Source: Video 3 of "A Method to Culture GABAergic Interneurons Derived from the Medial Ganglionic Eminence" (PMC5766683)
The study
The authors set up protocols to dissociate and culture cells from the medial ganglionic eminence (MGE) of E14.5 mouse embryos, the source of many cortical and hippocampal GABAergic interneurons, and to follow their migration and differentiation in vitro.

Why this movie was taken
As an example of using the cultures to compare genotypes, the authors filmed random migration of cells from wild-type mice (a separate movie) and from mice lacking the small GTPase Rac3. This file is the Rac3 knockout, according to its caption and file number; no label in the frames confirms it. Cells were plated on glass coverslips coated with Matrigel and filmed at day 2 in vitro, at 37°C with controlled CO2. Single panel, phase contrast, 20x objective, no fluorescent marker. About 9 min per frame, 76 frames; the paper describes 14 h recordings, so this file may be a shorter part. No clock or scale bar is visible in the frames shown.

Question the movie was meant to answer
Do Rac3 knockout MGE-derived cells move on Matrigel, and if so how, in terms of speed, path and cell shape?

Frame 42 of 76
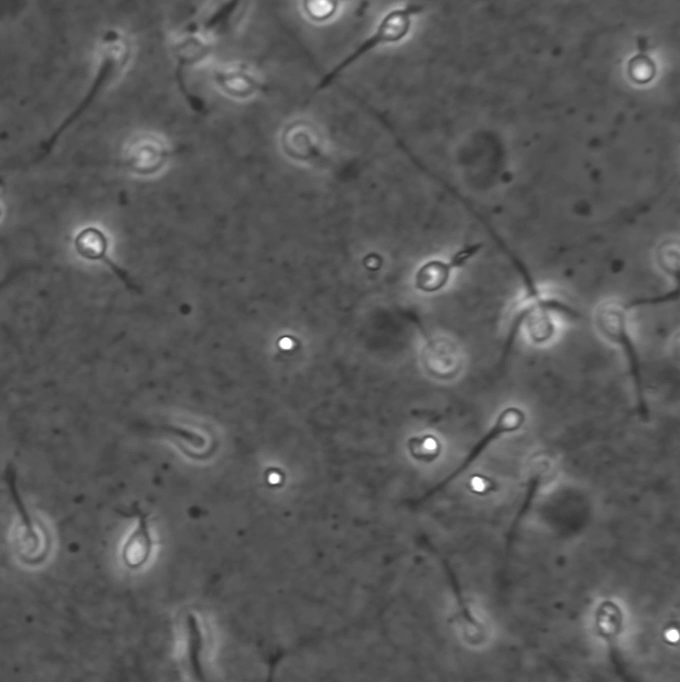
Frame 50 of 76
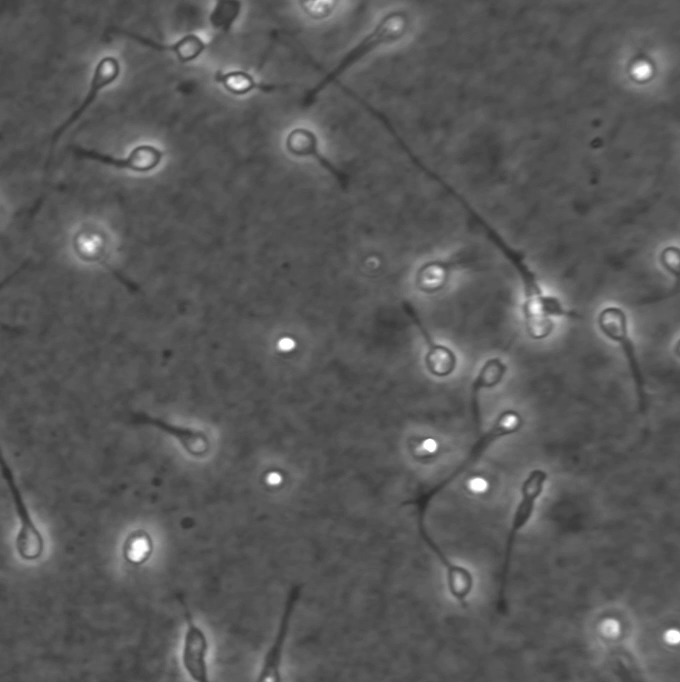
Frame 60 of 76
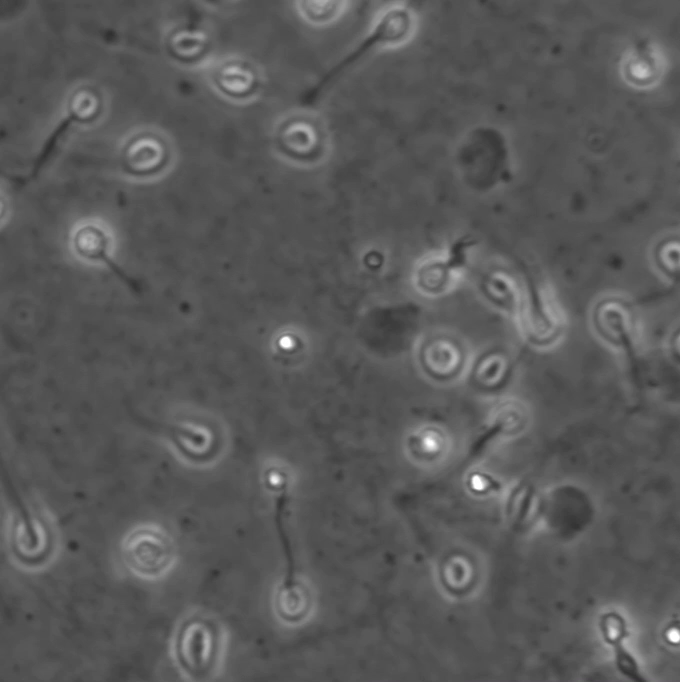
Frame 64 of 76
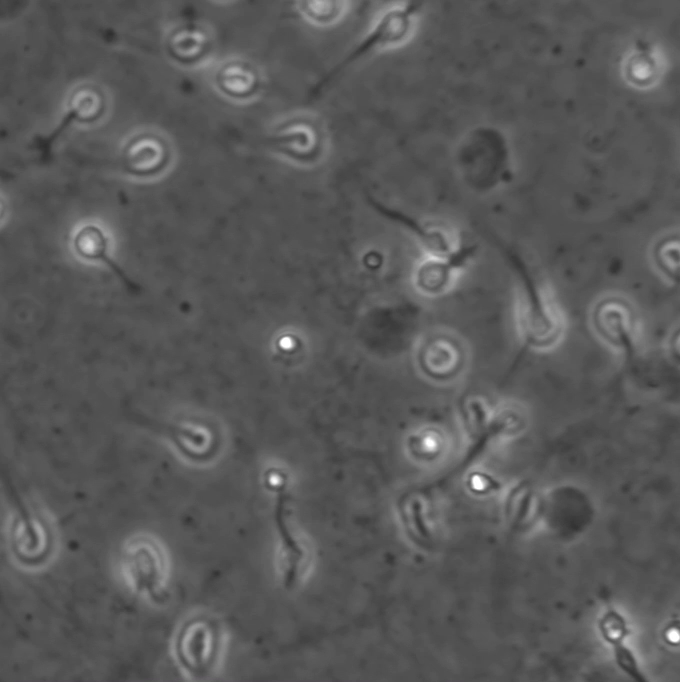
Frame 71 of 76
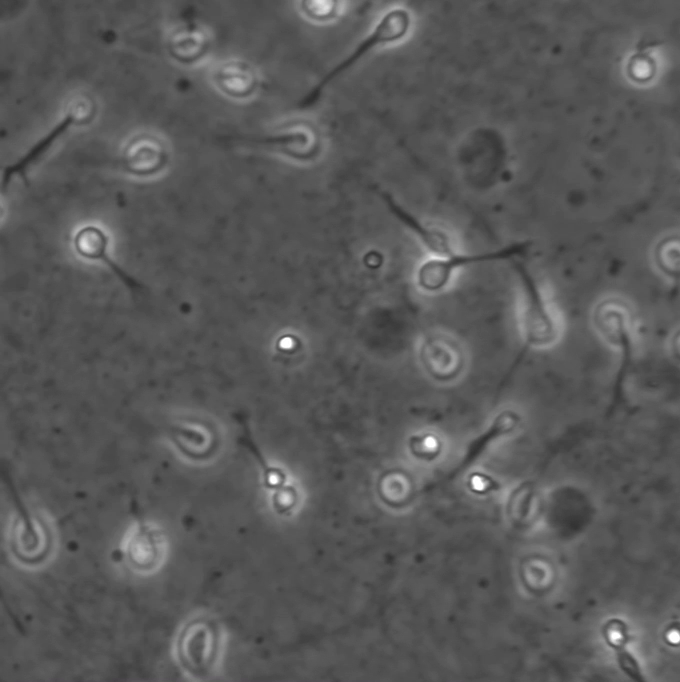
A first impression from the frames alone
Process contact with another body precedes soma advance in several cells: contact may license nuclear translocation. Seen: the lower cell's process meets a neighbour's growth cone at about frames 42-43, then its soma becomes hourglass-shaped and advances (46-50). The reversing cluster cell reaches its round neighbour by about 58, then separates and jumps (58-64). The bottom cell's process reaches the compact body at about 60, then its soma advances (63-71). Many cells whose processes reach nothing hold their somata for hours. Inference: a tip stuck to another cell may carry more tension than one on Matrigel, so the nucleus can be pulled. Counterexamples are the serial jumper (16-32) and the upper-left cell (50-54), which jump without visible contact, and the cluster process that touches its right-hand neighbour without a jump. Contact would therefore be one sufficient trigger at most, and the sample is small.

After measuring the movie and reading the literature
Touch not shown to trigger cell-body jumps
Only three of seven scored young neurons jumped within about 40 minutes after their leading arm touched another body, and untouched cells jump too, so touch is neither required nor reliably enough, though a weak helping effect cannot be excluded with so few cells.

Interneuron precursors grow a leading process, pause, and then jump with the cell body. The first reader proposed that touching another body licenses the jump.

The limits come first. A length-matched, blinded comparison of touched and untouched cells was not possible; contacts and steps were scored by eye in seven cells. A within-cell time-shift test gives 3 prompt jumps against 1.41 expected, p=0.079, ranging from 0.048 to 0.106 with window width, but 0.32-0.50 if contact must come first and 0.42 if its onset is one frame later. This neither establishes nor excludes a weak effect.

The three episodes are real. In the lower cell the tip meets a growth cone at 43, while the soma is already moving; the hourglass jump follows at 46-47. In the cluster cell, contact and soma emergence nearly coincide at 57-58, partly hidden. The bottom cell touches at a refocus frame, 60, and jumps at 62-64; it had jumped twice untouched and continues twice more beyond the body.

Four of seven contacting cells do not jump promptly: the growth-cone partner, the round partner, a second cluster cell that waits from 51 to 63, and a wild-type cell. The lower cell also waits 12 frames after its first jump, in visible contact until 59. Three cells here and a wild-type serial mover advance without visible contact. Process lengths at jumps mostly overlap. In three of seven cells a step also starts within five frames before contact.

Several measurements go against my reading. The lower cell was still until 42 despite an untouched process of about 111 px at frame 34, and the cluster cell was not seen to move before contact; their chance values are 0.25 and 0.07. A wild-type cell jumps about two frames after another's tip lands on its process. The compact body shifts about 1.3 px towards the oncoming soma at 63, against 0.3 px or less in controls, as if the process were stuck to it; optical overlap is possible.

What is seen is timing. Cause and mechanism are untested, and process growth, which leads to both contacts and jumps, is an unremoved confounder. Extension-driven tension is published as the trigger in olfactory interneurons (PMC11790904), as are pulling by the process and neighbour forces (PMC7490296). The source paper reports nucleokinesis and Rac3 speed and directionality, tracking isolated cells; supplementary figures add nothing on jumps.

Verdict: contact is not required and, in these seven cells, not reliably sufficient; ordinary saltatory migration is the better account.

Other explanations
1. Contact licenses the jump (is required): excluded as a general rule by untouched jumps, under 1%.
2. Contact is a sufficient trigger in some cells, or helps a paused cell, about 20%. For: events 1 and 2, the touched WT cell, and the broad-window test (p about 0.08). Also, the compact body touched in event 3 shifts about 1.3 px towards the oncoming soma at frame 63 (control bodies 0.3 px or less), with a smaller repeat at 67: the process may be stuck to it and loaded during the jump. Against: 4 of 7 contacts without prompt jump; the result vanishes if contact must precede; one tug, coincident with the jump, with possible optical overlap.
3. Focus artefact, about 5%: can shift event 3's contact time only, not events 1 and 2.

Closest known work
PMC11790904 (opened), nearest: in olfactory interneurons, process extension raises membrane tension, opens Tmem63b, and drives soma translocation. Same: process tension sets the jump. Differs: extension, not contact, is the trigger; other cell type.
PMC7490296 (review, opened): the leading process pulls the soma, and neighbouring cells can supply force.
PMC4522564 (opened): MGE cells move faster on N-cadherin, while tight cell-cell contact on laminin goes with slow motility; single contacts are not timed in the passages read.
PMC5847171 (opened): intrinsic control of pausing and nuclear jumps through CCP1.
Left as new: only the timing of one contact relative to one jump, which is not established here.

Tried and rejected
Drift or splicing as cause of jumps: rejected. My first argument, that lags of 0-4 frames are expected from the 5.3-frame rhythm (57% within 3 frames, 75% within 4), holds for the already active event 3 cell only; for the event 1 and 2 cells the chance values for 0-4 frames are 0.25 and 0.07, so I withdrew it as a general argument. Template registration stuck partly at integer starts, so the centroid is the main measure; frame 73 onward is contaminated by the soma. First centroid script failed. Negative control: 3 of 7 cells also have a step starting within the 5 frames BEFORE contact (42, 55, 48). Searches (20, 21, 22, 27, 28, 33) found no direct report of contact-triggered translocation.

